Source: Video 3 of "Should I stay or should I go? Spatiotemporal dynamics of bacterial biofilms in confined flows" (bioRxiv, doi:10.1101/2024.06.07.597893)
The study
The authors let Pseudomonas aeruginosa settle in a straight microchannel (PDMS on glass, 100 × 100 µm cross-section), then push culture medium through at a constant flow rate and follow the bacteria by microscopy and pressure recording.

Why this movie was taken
It belongs to separate experiments on the initial phase of attachment, filmed at higher magnification and frame rate than the long biofilm runs. Matching movies were made at 0.2 and 2 µL/min; this one is labelled Q = 20 µL/min. Cells are strain PAO1 GFP (apparently wild type), left 3 h without flow before brain heart infusion medium was started. Single grey panel, differential interference contrast (DIC), no fluorescence shown; 40× objective, cells on the glass surface. One frame every 2 min; printed clock (hours:minutes) from 00:00 to 03:32. Scale bar 10 µm. The flow direction is not marked in the frames.

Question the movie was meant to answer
What do bacteria on the glass do during the first hours of flow at this rate, and how does their number on the surface change, if at all?

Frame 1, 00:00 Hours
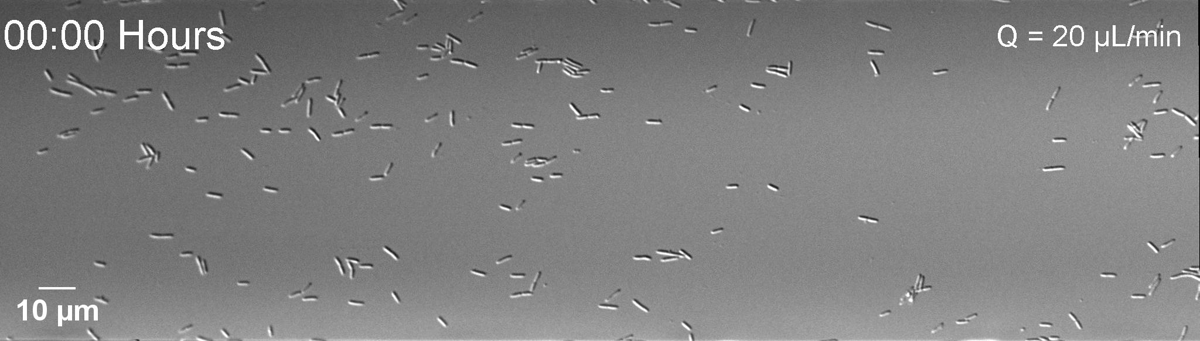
Pseudomonas aeruginosa is founding a population on glass, and the experiment tests whether these cells can hold on and multiply once medium flows past. Each rod has a polar flagellum and retractile type IV pili, neither resolved by DIC. From other work, cells first attach reversibly, often by one pole, then lie flat and strengthen their hold with adhesins and matrix such as Psl, as surface sensing raises cyclic-di-GMP. Pili also let them twitch across the surface. At 20 µL/min, I estimate a mean speed near 30 mm/s and a wall shear stress of a few pascals. Flow supplies nutrients but also drags on cells, so surface number will reflect division and arrival against detachment.

After 3 h without flow, the population is a sparse, uneven scatter of roughly a hundred or more rods, with much glass still bare. Most are single cells lying flat, but several are pairs joined end to end or pinched at mid-length, so growth and division are probably under way. Small groups of rods meeting at angles may be young sibling clusters or cells that settled together. Many rods lie roughly along the channel's probable long axis, yet others point across it, so alignment is incomplete. There is no mature biofilm. One frame cannot show which cells are firmly attached.

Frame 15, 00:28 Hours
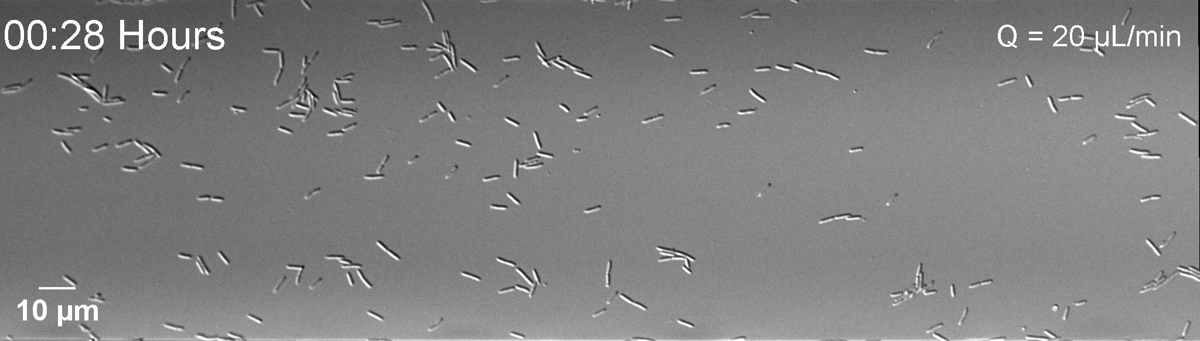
The founding population is already multiplying on the glass: P. aeruginosa cells grow, divide and change position, although much of the glass stays bare. Near the left end, a long rod seen at the start is replaced by two short rods end to end by 00:10, most likely a division, which strengthens the earlier inference of growth. Many isolated rods shift by micrometres between frames or leave their original sites. Some neighbours appear to move in different directions, which suggests pilus-driven twitching rather than drag alone, though two-minute sampling cannot rule out detachment followed by new arrival.

Clusters are more persistent. Rods gather around the very long cell at the left, and the nearby small group keeps its site while its members lengthen and rearrange. Division, twitching encounters and adhesive matrix may all contribute. The area covered by cells rises by about a quarter in these 28 min, with the middle still sparse, so growth and any arrivals are already outpacing departures.

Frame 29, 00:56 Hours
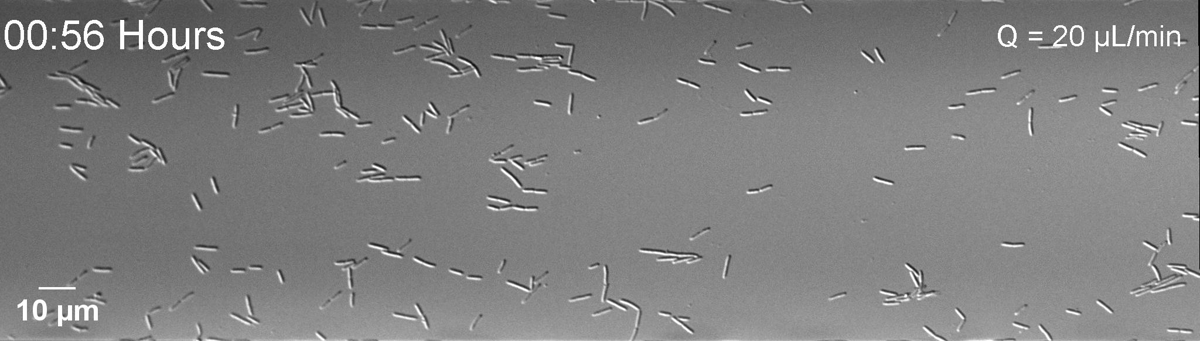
P. aeruginosa daughters are dispersing after division while the clusters hold, so the population grows both in place and across the glass. Below the small left-hand cluster, two rods lying end to end at 00:28 have a clear gap between them by about 00:36, then turn across their original line a few micrometres apart. Independent pivoting fits type IV pili pulling each daughter, with drag perhaps assisting.

The small cluster keeps its place but not its exact arrangement. Its rods fan from a common meeting point, and a neighbouring rod or pair joins or brushes it around 00:38. Polar adhesion, sibling growth and sticky matrix could all hold such a fan. The "very long cell" noted earlier is now better read as several staggered rods, either a divided filament or a chain of siblings.

The area covered by cells rises by about 30% in this interval, though the central glass stays sparse. Isolated rods in the first hour elongate fast enough to double in about 50 min, which would add nearly 50% over 28 min if every offspring stayed. A sizeable share of the new growth is therefore probably leaving.

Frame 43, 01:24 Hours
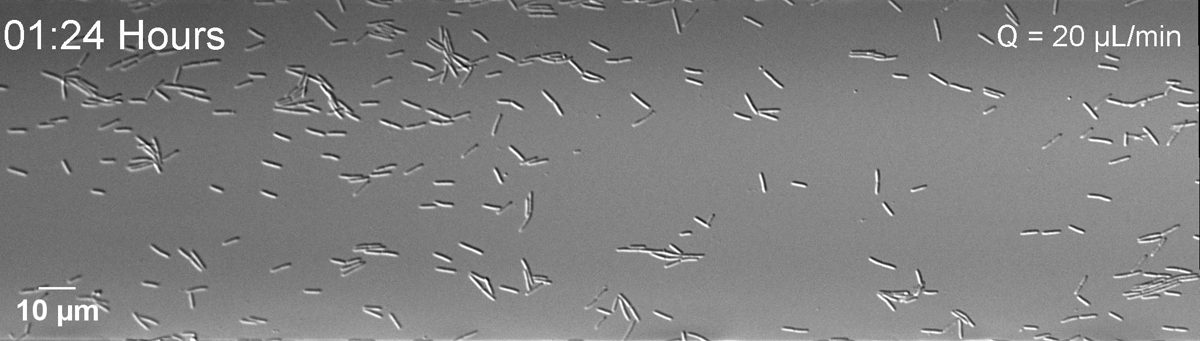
The P. aeruginosa population keeps gaining cells at a steady pace, because clusters hold and capture some offspring while other rods spread across the glass as singles. The area covered by cells rises by about a quarter in 28 min. Rods look more numerous in the left half and at the right edge, where a group has thickened into a stack of side-by-side cells, though arrivals could also contribute.

Below the upper-left cluster, two rods in a V slide end to end by 01:00, are three by 01:06 (probably after a division), then separate by 01:20, and one pivots. This stepwise separation fits twitching better than simple washing away.

The small fan now takes in one of the two siblings that parted below it earlier. That long rod reaches the fan's tip at 01:12, lies in line with it at 01:14 and is probably packed into it by 01:16. The other sibling divides by 01:14; its two short daughters separate, and one pivots and crawls off below the fan. The fan's rods converge on one shared pole, suggesting polar adhesion. The cluster above it lengthens until its chain briefly meets a neighbouring group at 01:20, then a gap reopens, so the contact isn't yet a lasting bond. The faint diagonal rods probably reflect DIC's directional contrast, not lift-off.

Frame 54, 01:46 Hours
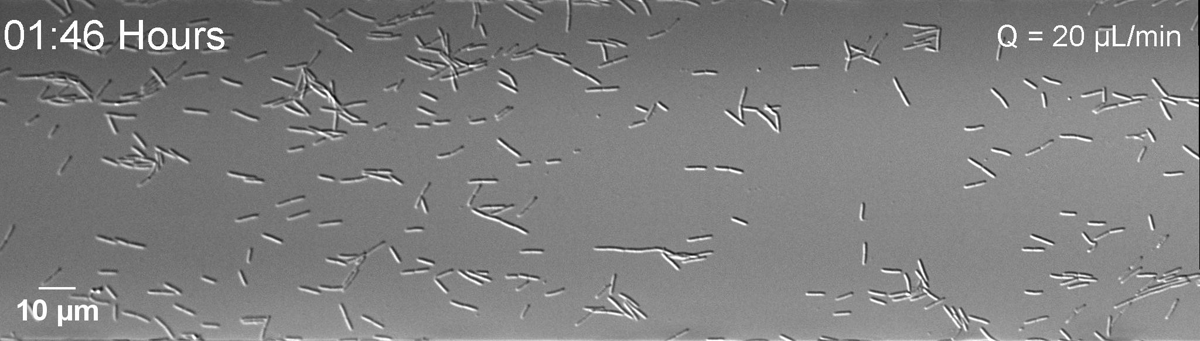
The P. aeruginosa clusters are growing outward while also shedding members, so they seed nearby glass as well as accumulating cells. The small fan keeps its shared pole and packs tightly at 01:32. From 01:36 its upper rods peel away, some forming a staggered line and two a side-by-side pair. By 01:46 the fan has opened into a looser spray, while its core holds its site. Rods leaving in different directions fits twitching better than drag alone.

The two clusters above nearly link through end-to-end rods at 01:32, separate, then link by 01:46, so contact is still being made and broken. The lower-central chain extends by roughly a third, from about 16 to 22 µm, but most of that comes between 01:32 and 01:36 as rods lying alongside slide out to its end. That step is too fast for growth alone. The group near the lower right edge of the bare glass gains rods, probably partly through division. Near the upper edge, rods assemble into a parallel stack.

The area covered by cells rises by nearly a fifth, supporting net gain. The open stretch right of centre is still the sparsest, yet it gains proportionally more than the crowded left half, so dispersing offspring or arrivals are settling there too.

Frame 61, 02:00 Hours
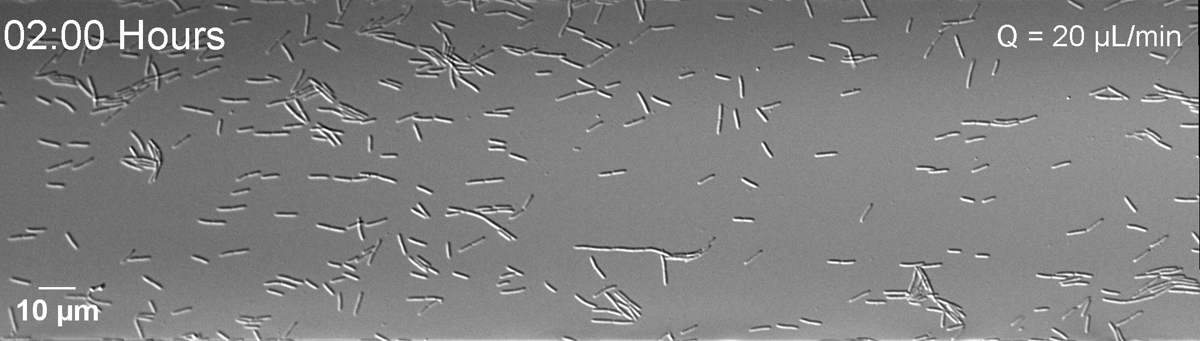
The P. aeruginosa clusters are acting as hubs that release some cells and capture others, so their sites persist while their membership turns over. The small fan loses rods from its right side by 01:56, and several on its left drift off as separate singles from 01:52. The remaining rods pack again into a tight fan by 02:00, which suggests that the core adheres better than its edge.

Just above, the two rods of the V join the cluster one after the other, at about 01:50 and 01:56, while rods leave its left arm. The link to the neighbouring group now lasts and thickens into a bundle, so the earlier transient contact has become more stable. Pili and sticky matrix probably both contribute.

Not every grouping holds: the parallel stack near the upper edge opens from 01:48 and has dispersed by 02:00, and an angular central group loosens into singles. Number appears to be still rising modestly, with a few more singles in the sparse middle, from dispersal or new arrival.

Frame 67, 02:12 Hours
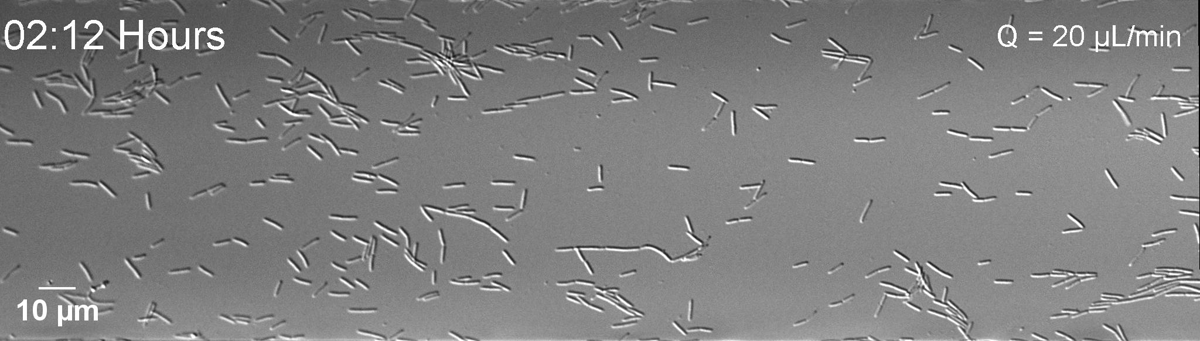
The P. aeruginosa clusters keep exchanging members with the surrounding glass, and one sequence now links division directly to that exchange. To the right of the small fan, a pinched rod becomes two rods end to end by 02:04, most likely daughters. They are several micrometres apart by 02:06. One then seems to move step by step to the edge of the cluster above, reaching it by 02:12, while the other stays out on the glass. Separation in different directions fits twitching, though cell identity is uncertain at two-minute sampling.

The small fan sheds a rod from its lower side at 02:02–02:04. That rod is soon paired with another, and the pair drifts away. The remaining rods slide into a narrower, staggered bundle, still converging at one end, consistent with polar adhesion. The linked cluster above persists, and the bundles at the lower right lengthen. The lower-central chain, nearly straight at 02:00, bows into an arch near one end by 02:12; cells growing between two held points would buckle in this way.

The area covered by cells rises by about 8%. The sparse stretch right of centre gains at least as fast, in proportion, as the crowded left half, so recruitment is not confined to existing residents.

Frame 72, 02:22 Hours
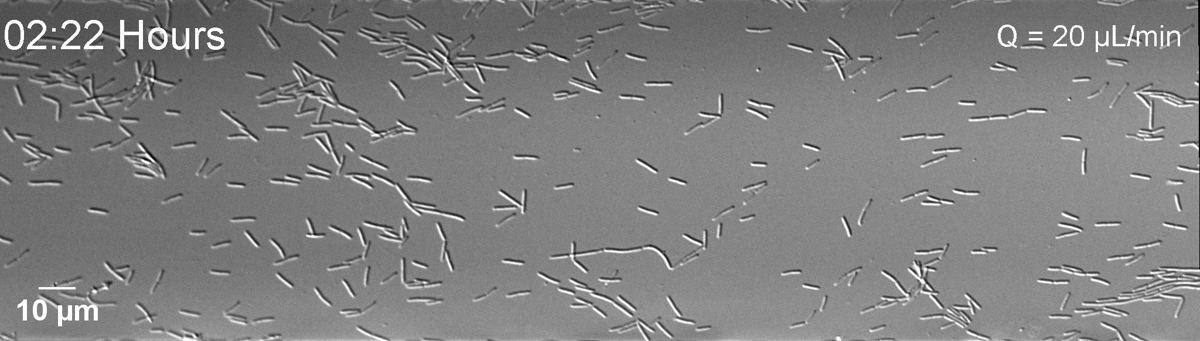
The P. aeruginosa clusters are now extending chains of rods into the gaps between them, so new contacts form even as individual cells leave. Below the cluster left of centre, scattered rods gather by 02:20–02:22 into a staggered, nearly continuous line reaching toward the lower group, while the arc of rods previously there has come apart by 02:14. In the upper-left cluster, crossing rods bridge its two arms by 02:20–02:22.

Rods to the left of the small fan assemble from loose pairs into an angular knot by 02:20–02:22, probably through twitching encounters and sticky contacts, though division may contribute. The fan itself loses two upper rods, which by 02:18 lie end to end just outside it, yet its core keeps the shared pole, again fitting polar adhesion. The lower-central stack instead spreads into a looser diagonal spray, while the arch in the chain above it steepens and both its ends hold.

The area covered by cells rises by about 9%. The stretch right of centre fills faster in proportion than the crowded left half, so cells are accumulating on open glass as well as near residents.

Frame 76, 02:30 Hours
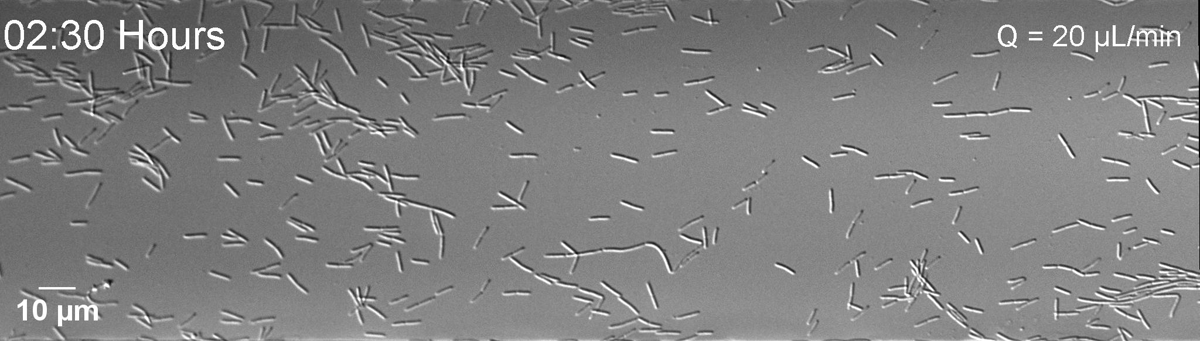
The P. aeruginosa clusters are consolidating where they are anchored, while looser groups break up and rods gather at new sites. In the upper-left cluster, the few rods crossing between its arms thicken into a bundle by 02:28–02:30, so this bridge is gaining cells. The small fan still converges on one pole. Its lowest rod swings outward from 02:26 while its tip stays there, direct support for polar adhesion.

The angular knot to its left is less stable: it draws together at 02:24, opens at 02:26, then regathers slightly to the right with changed membership, so contact alone does not secure it. Below it, a long, probably predivisional rod advances about 10 µm in steady steps along its length, most likely by twitching, though drag could assist.

Near the lower edge, left of centre, rods converge into a new star-shaped group from 02:26. The lower-central spray thins into a longer line. Number looks similar or slightly higher, with the central glass still sparse.

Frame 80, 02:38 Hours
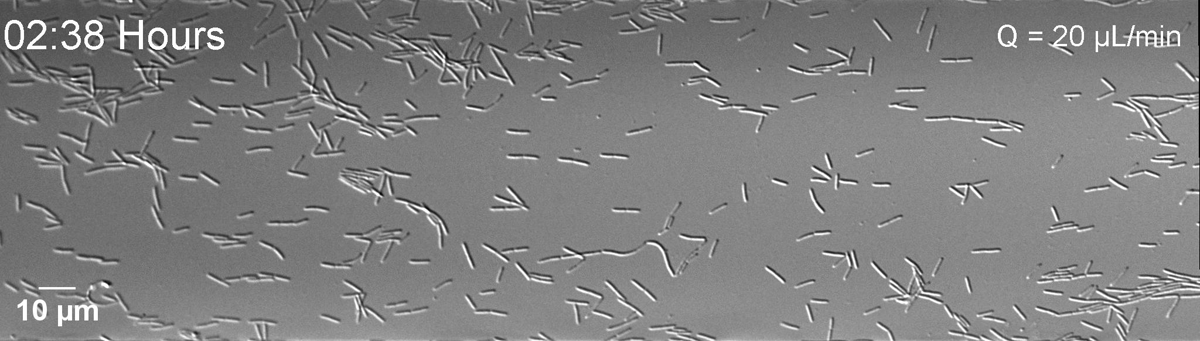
The P. aeruginosa population is still reorganising by surface movement, and neighbouring cells now travel opposite ways under the same flow. The long rod left of the small fan advances another 5 µm or so and meets the fan's left side by 02:38. Meanwhile, a rod just below it pivots, shifts several micrometres the other way and touches a separate small group by 02:36. Drag alone would not readily do this; pilus-driven twitching fits better.

The small fan lets its two lowest rods splay away by 02:34, but by 02:38 they hang end to end from its lower tip, and the rest slide into a staggered chain. The shared pole is therefore probably a renewable contact rather than a fixed anchor. The upper-left cluster instead draws rods into a denser, radiating hub.

Left of centre, the lower line gathers a stack at its upper end as a gap opens toward the cluster above. The lower-central line breaks into singles, while a new star forms right of centre. The area covered by cells rises by about 7%, so redistribution is the larger visible change in this interval.

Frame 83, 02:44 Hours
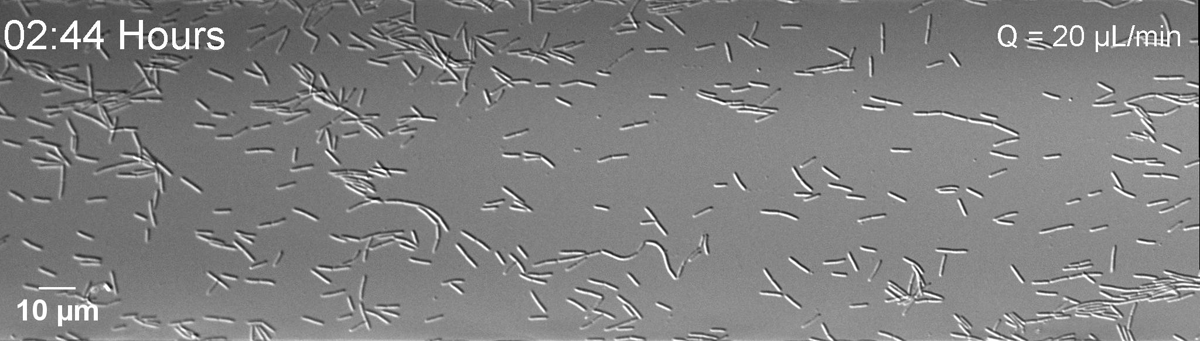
The P. aeruginosa clusters are linking into chains end to end, so contact at cell poles is now joining neighbouring groups. Below the upper-left hub, a free rod reaches the tip of an upright rod on the small fan by 02:42. By 02:44 a rod, probably the same one, has swung to the other side and closes the gap between fan and hub. That sequence suggests twitching capture followed by pivoting on a sticky pole, more than growth. To its left, three rods form a similar string.

Left of centre, the side-by-side stack becomes linked to the curved chain beside it through a slender rod by 02:44, so it is being drawn into a larger arrangement. The S-shaped resident at lower centre is the bent end of the lower-central chain. It holds its site, yet its longest cell, with no clear constriction, lengthens from about 13 to 14 µm. It is probably a firmly held filament that delays division and buckles as it grows.

The star right of centre splits by 02:42 and scatters, while the staggered upper-central line draws into a side-by-side bundle. The area covered by cells rises by only a few per cent, so redistribution still dominates.

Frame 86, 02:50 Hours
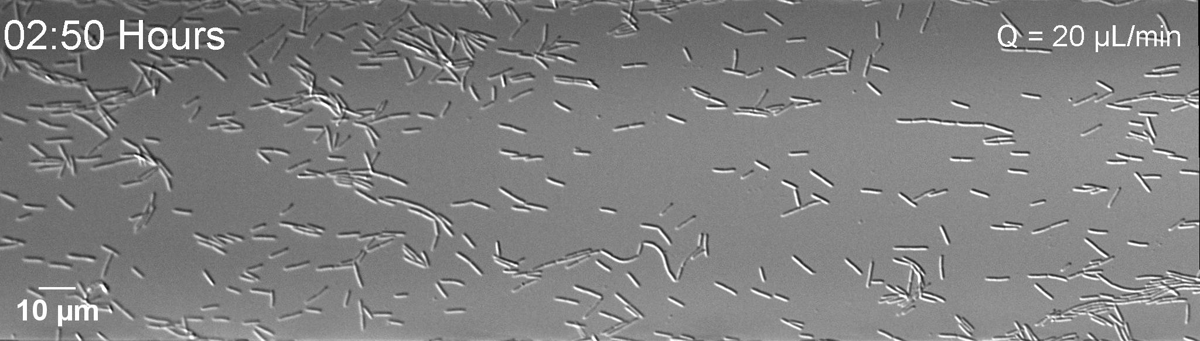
The P. aeruginosa clusters are still trading members, with links between groups forming and breaking within minutes. The link from the upper-left hub to the small fan has reopened, while a slender rod at the hub's tip reaches the group beside the fan by 02:48. The fan's downward tail has also separated, so the end-to-end contact in the last note was temporary.

Left of centre, the stack keeps its side-by-side core and its contact with the curved chain. It releases a slender rod that had touched their junction until 02:46, while two rods from a loose V join its opposite end by 02:50. On its far side, one rod swings upright while keeping contact at one end, again suggesting polar adhesion.

Below, a long rod advances as a rod at the tip of a neighbouring chain comes away; by 02:50 they probably lie side by side, consistent with twitching capture. Nearby, an upright rod completes a Y-shaped link that holds from 02:48.

The S-shaped resident stays put while it slowly lengthens, so firm attachment varies between cells. Overall cover gains only a few per cent; redistribution dominates.

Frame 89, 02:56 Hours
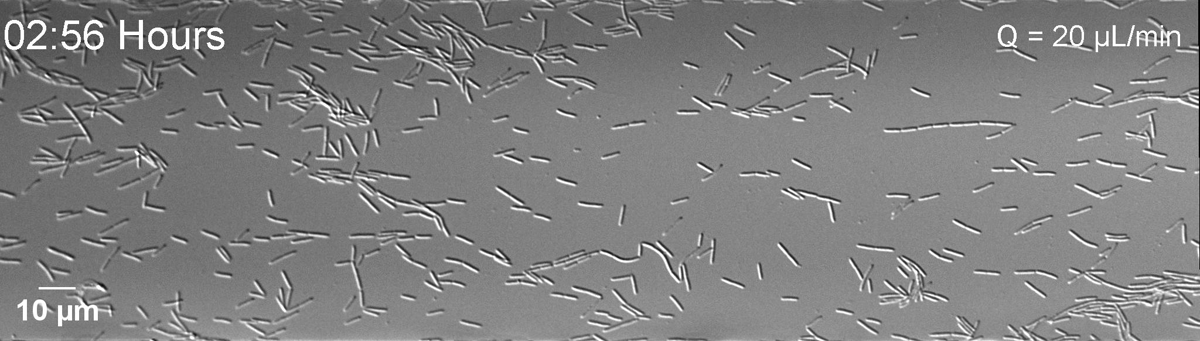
The P. aeruginosa population is growing by division, and its daughters then enter the same exchange between clusters. Beside the stack left of centre, one pinched rod or joined pair about 9 µm long stays intact until 02:54. By 02:56 it has become two rods of roughly half that length, about 4 µm apart, so separation takes under two minutes and was probably helped by twitching.

The cluster above the stack packs its lower end into a tighter side-by-side group. In the gap beneath it, upright rods increase from a loose group of three to a row of about six, partly bridging toward the stack, probably through recruitment. The Y-shaped link below also lengthens.

Right of centre, a bent string of rods straightens by 02:54 and tilts by 02:56 while staying joined. It lengthens from about 32 to 35 µm without visibly gaining a rod at its ends. It therefore behaves like unseparated siblings or a septated filament growing from within. Nearby, four rods close into a box at 02:52 and reopen by 02:54, so contact alone still does not secure them. Overall cover gains only a few per cent.

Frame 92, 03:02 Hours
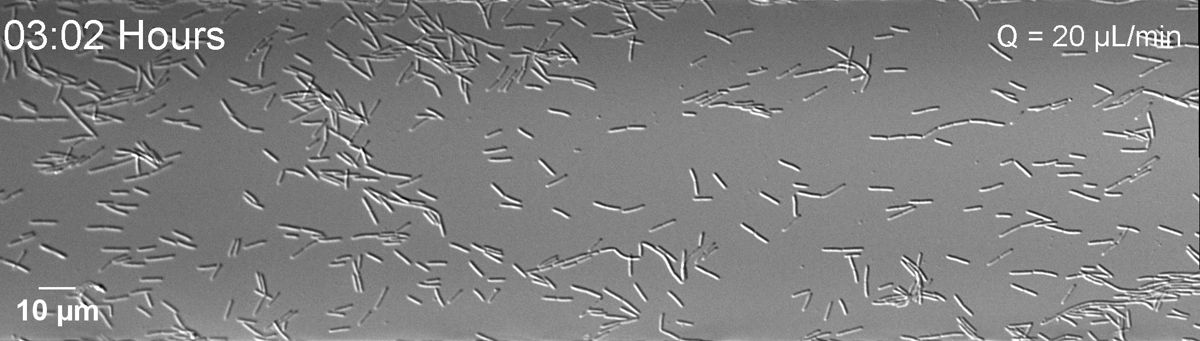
The *P. aeruginosa* clusters are rewiring again, with end contacts forming and loosening while cells keep twitching. In the upper-left group, the outlying angular knot opens by 02:58 and breaks up by 03:00, and rods there lie end to end in a line by 03:02. A nearby unpinched cell about 13 µm long, probably delayed in division, holds its site as a rod swings from the chain above toward its upper end. Its steadiness suggests a longer adhesive contact, though I can't measure that.

Below the neighbouring cluster, the upright row tilts and thins by 03:00, leaving a slanting link toward the stack left of centre by 03:02. The Y-shaped link lower down falls apart, so recruitment hadn't secured either arrangement.

Right of centre, the joined string slides about 3 µm along its length, bends at one joint and grows from about 35 to 38 µm. Its rods therefore move and grow together, supporting unseparated siblings or a septated filament. The S-shaped resident keeps its site. Overall number looks similar, so redistribution still dominates.

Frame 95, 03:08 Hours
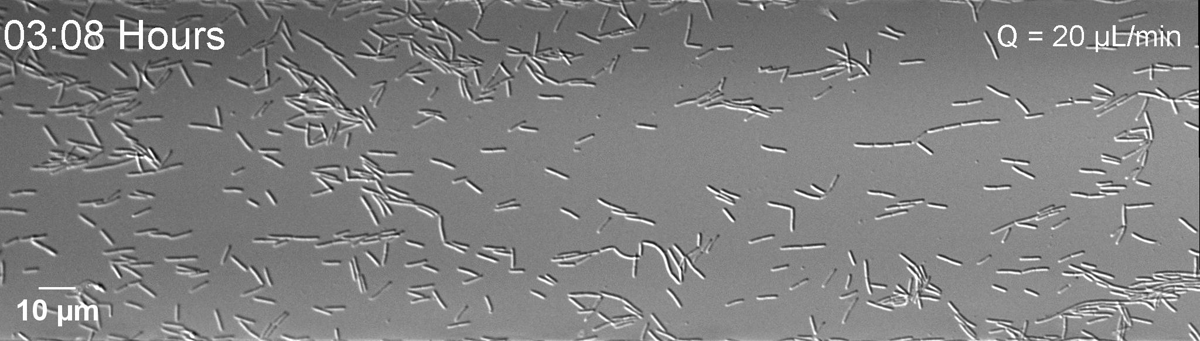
The P. aeruginosa clusters are pulling their members back to each side of a broken link while tightening contacts elsewhere. The slanting string toward the stack left of centre thins by 03:04, leaving a clear gap of several micrometres at 03:06. Rods near its upper end gather beneath the neighbouring cluster, forming an angular box by 03:08. Those below pack into the stack, which stays connected to the curved chain. Retreat in opposite directions again fits twitching better than drag alone.

In the upper-left group, the long cell that had held its site bends at mid-length by 03:04. By 03:06 two rods of about half its size stand in its place, probably daughters: one keeps the old lower contact, and the other has moved several micrometres off.

Right of centre, the long string straightens by 03:04 and kinks at a middle joint by 03:06. A free short rod from just beside it reaches that joint and projects from it by 03:08, so it is a newcomer rather than a member. The curved chain nearly reaches the S-shaped resident at 03:06, but the gap reopens by 03:08, while two lines left of it merge by 03:04 and stay joined.

Number is only slightly higher over this interval.

